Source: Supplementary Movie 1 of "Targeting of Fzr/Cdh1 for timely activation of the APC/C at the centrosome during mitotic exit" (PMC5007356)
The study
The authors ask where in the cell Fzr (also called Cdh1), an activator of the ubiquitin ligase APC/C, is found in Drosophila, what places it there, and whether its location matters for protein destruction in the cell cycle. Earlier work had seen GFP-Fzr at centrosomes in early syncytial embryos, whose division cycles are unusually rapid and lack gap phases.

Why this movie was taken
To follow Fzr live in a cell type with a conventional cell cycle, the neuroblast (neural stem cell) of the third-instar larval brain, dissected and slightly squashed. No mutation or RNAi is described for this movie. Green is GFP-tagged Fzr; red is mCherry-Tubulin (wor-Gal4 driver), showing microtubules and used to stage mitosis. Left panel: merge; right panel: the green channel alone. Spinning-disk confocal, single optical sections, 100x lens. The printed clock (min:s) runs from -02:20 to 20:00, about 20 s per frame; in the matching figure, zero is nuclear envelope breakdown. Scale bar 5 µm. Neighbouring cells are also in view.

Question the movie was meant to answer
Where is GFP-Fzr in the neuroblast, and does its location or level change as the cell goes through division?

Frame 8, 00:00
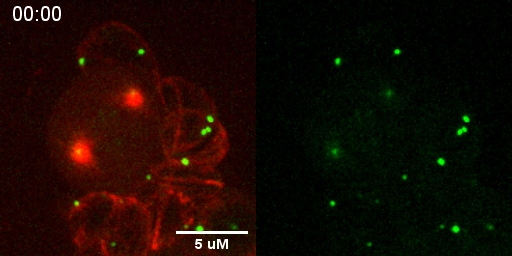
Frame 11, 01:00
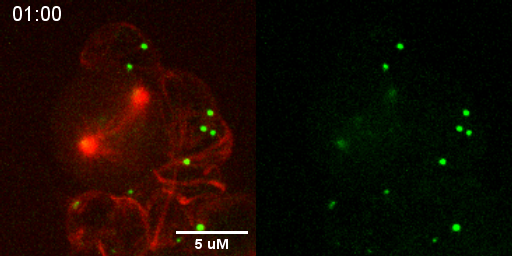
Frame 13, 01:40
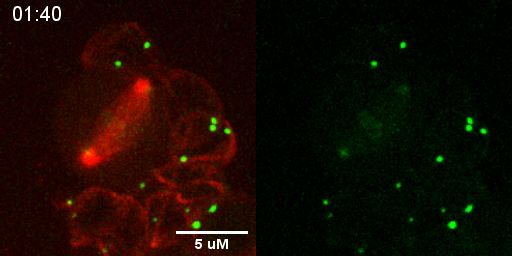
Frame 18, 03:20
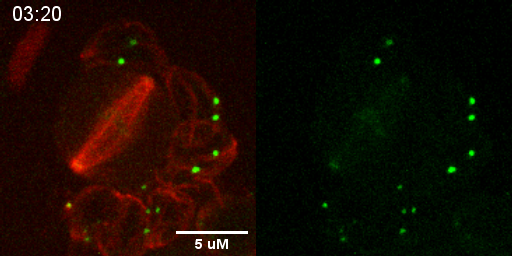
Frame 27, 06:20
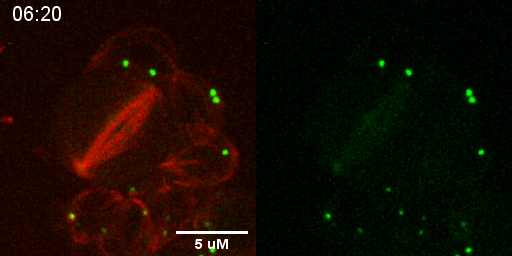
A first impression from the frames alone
A clumpy Fzr pool occupies the equator during prometaphase and metaphase and disappears just before visible anaphase. Fzr forms clumps at the equator by about 01:40. They persist beside the tubulin-poor spindle core to about 05:40, then fade by 07:00 while the spindle is still compact and the dimmer spindle haze is unchanged. Tubulin is not densest there, so bleed-through does not explain the patch. The background mentions only centrosomes. Phosphorylated Fzr is expected to be unable to activate APC/C at this time. The pool could be Fzr on kinetochores or chromosomes, perhaps through motifs it shares with Fzy, or Fzr parked in an inactive state. The loss could mark checkpoint silencing, chromosome alignment or local dephosphorylation.

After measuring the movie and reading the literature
Fzr briefly gathers at mid-spindle before anaphase
In the one dividing fly neural stem cell filmed, a tagged cell-cycle protein known for sitting at centrosomes also forms faint clumps at mid-spindle, possibly on the chromosomes' attachment sites, and loses them just before the spindle visibly opens for anaphase.

What cannot be settled comes first: this is one cell, in one optical plane, with a polyubiquitin-driven transgene, no kinetochore or DNA marker, and no second GFP-Fzr movie. The site and cause of the signal are inferred.

What is seen is solid for that cell. As the spindle forms, faint green clumps appear between the poles, first nearer one pole (frames 11-12), then as a transverse band near the middle. The equator exceeds the half-spindle in 14 of 14 frames from 13 to 26, by 8.9 grey levels on average; 13 frames before and after average 0.05. Tubulin leakage predicts about 18 where about 29 is measured. The weak haze along the spindle does follow tubulin and may be partly leakage.

The patch fades over frames 25-29. Half-spindle haze is unchanged in frames 26-29, the spindle dims in frames 30-31 and lengthens from frame 32, so loss of focus is unlikely. Two corrections apply to the first reader. Across the spindle, the clumps sit on the tubulin ridges beside the dark core. And "before visible anaphase" means before the spindle opens, because chromatids are unseen.

The best guide to identity is the authors' GFP-Fzy cell. Fzy, which they place on kinetochores, makes a similar, far clearer band that also goes (frames 46-49) before the spindle's main dimming (50-55). AurA-GFP with the same tubulin marker shows no patch. I infer a weak kinetochore or centromere pool of GFP-Fzr, about 70% likely. Evidence against is real: Fzy spots split as they fade, but the Fzr pool never measurably does, and fixed mitotic cells in Fig. 2a and 2c show no obvious dots. Whole-chromosome binding is the main rival, though nothing green travels polewards. Checkpoint silencing and dephosphorylation are untested.

The passages read describe Fzr in mitosis only at centrosomes, yet the 02:00 tile of Fig. 2d shows the haze without comment. Figs 1 and 5 and Supplementary Figs 3 and 4 do not decide the matter. The nearest paper opened, PMC5155540, shows GFP-Fzy on neuroblast kinetochores until anaphase onset. What remains new is the same kind of pool for Fzr. The 2002 paper that made the line could not be opened, so novelty is provisional.

Decisive tests: a kinetochore marker with GFP-Fzr, live fosmid-level Fzr-GFP, and the equator measurement in the eight cells behind Fig. 2e.

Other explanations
1. Whole-chromosome (DNA) binding, ~15%. For: mid-spindle position, coarse clumps, no sister-kinetochore splitting resolved. Against: 2-3 discrete clumps; nothing green is carried polewards.
2. Tubulin bleed-through, <3%. For: haze tracks tubulin. Against: equator about 10 units above prediction, with tubulin dipping there axially; AurA-GFP control has equator 17-18 against half-spindle 15.5-23 (compressed file, different scale).
3. Binding to overlapping mid-spindle microtubules or matrix, ~10%. For: clumps lie on tubulin ridges. Against: gone in anaphase although bundles persist.
4. Focus change, ~5%, for the loss only. For: single plane. Against: spindle, poles and haze stable in frames 26-29; fade is graded.
5. Overexpression-driven site: compatible with the best explanation, not excluded.

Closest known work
Nearest opened: PMC5155540: GFP-Fzy in larval neuroblasts appears on kinetochores right after nuclear envelope breakdown and stays visible until anaphase onset; its level there falls in BubR1 KEN1 and KAN mutants. Same cell type, schedule and tag; differs in that it is Fzy/Cdc20. Left as new: the same kind of pool for Fzr/Cdh1, in one cell, without a kinetochore marker.
PMC5007356 (source, opened): Fzy at kinetochores, Fzr only at centrosomes.
PMC7026481 (opened): EGFP-Fzr BAC in larval brain, centrosome-like dots; passages found do not describe mitotic kinetochores.
PMC3285604 (opened): single Plasmodium CDC20/CDH1, nuclear GFP; no comparable result in passages read.
PMC9273091, PMC2635356 (opened): reviews; nothing on Cdh1 at kinetochores in passages found.
PMC2173543 (Raff 2002, source of the GFP-Fzr line): tried, NOT readable. From memory it reports both activators on spindles, Fzy at kinetochores and centrosomes, Fzr at centrosomes; unchecked. Ten searches gave no title or opening reporting Cdh1/Fzr on kinetochores.

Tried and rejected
Tubulin bleed-through as source of the patch (rejected). Repeated frames or panel misregistration (rejected). Defocus as cause of loss (disfavoured). Looking for sister splitting before loss, as in Fzy: not found. "Tubulin-poor" location: holds along the axis only. Automatic pole tracking slid inward in frames 20-29 and was reset by eye. In the AurA control the half-spindle maximum was inflated by a pole in frames 1-5; frames 6-7 are clean. Absolute brightness was not compared between movies (unknown display scales). Raff 2002 could not be opened (28 wrong ids; a check right id, not in the collection).

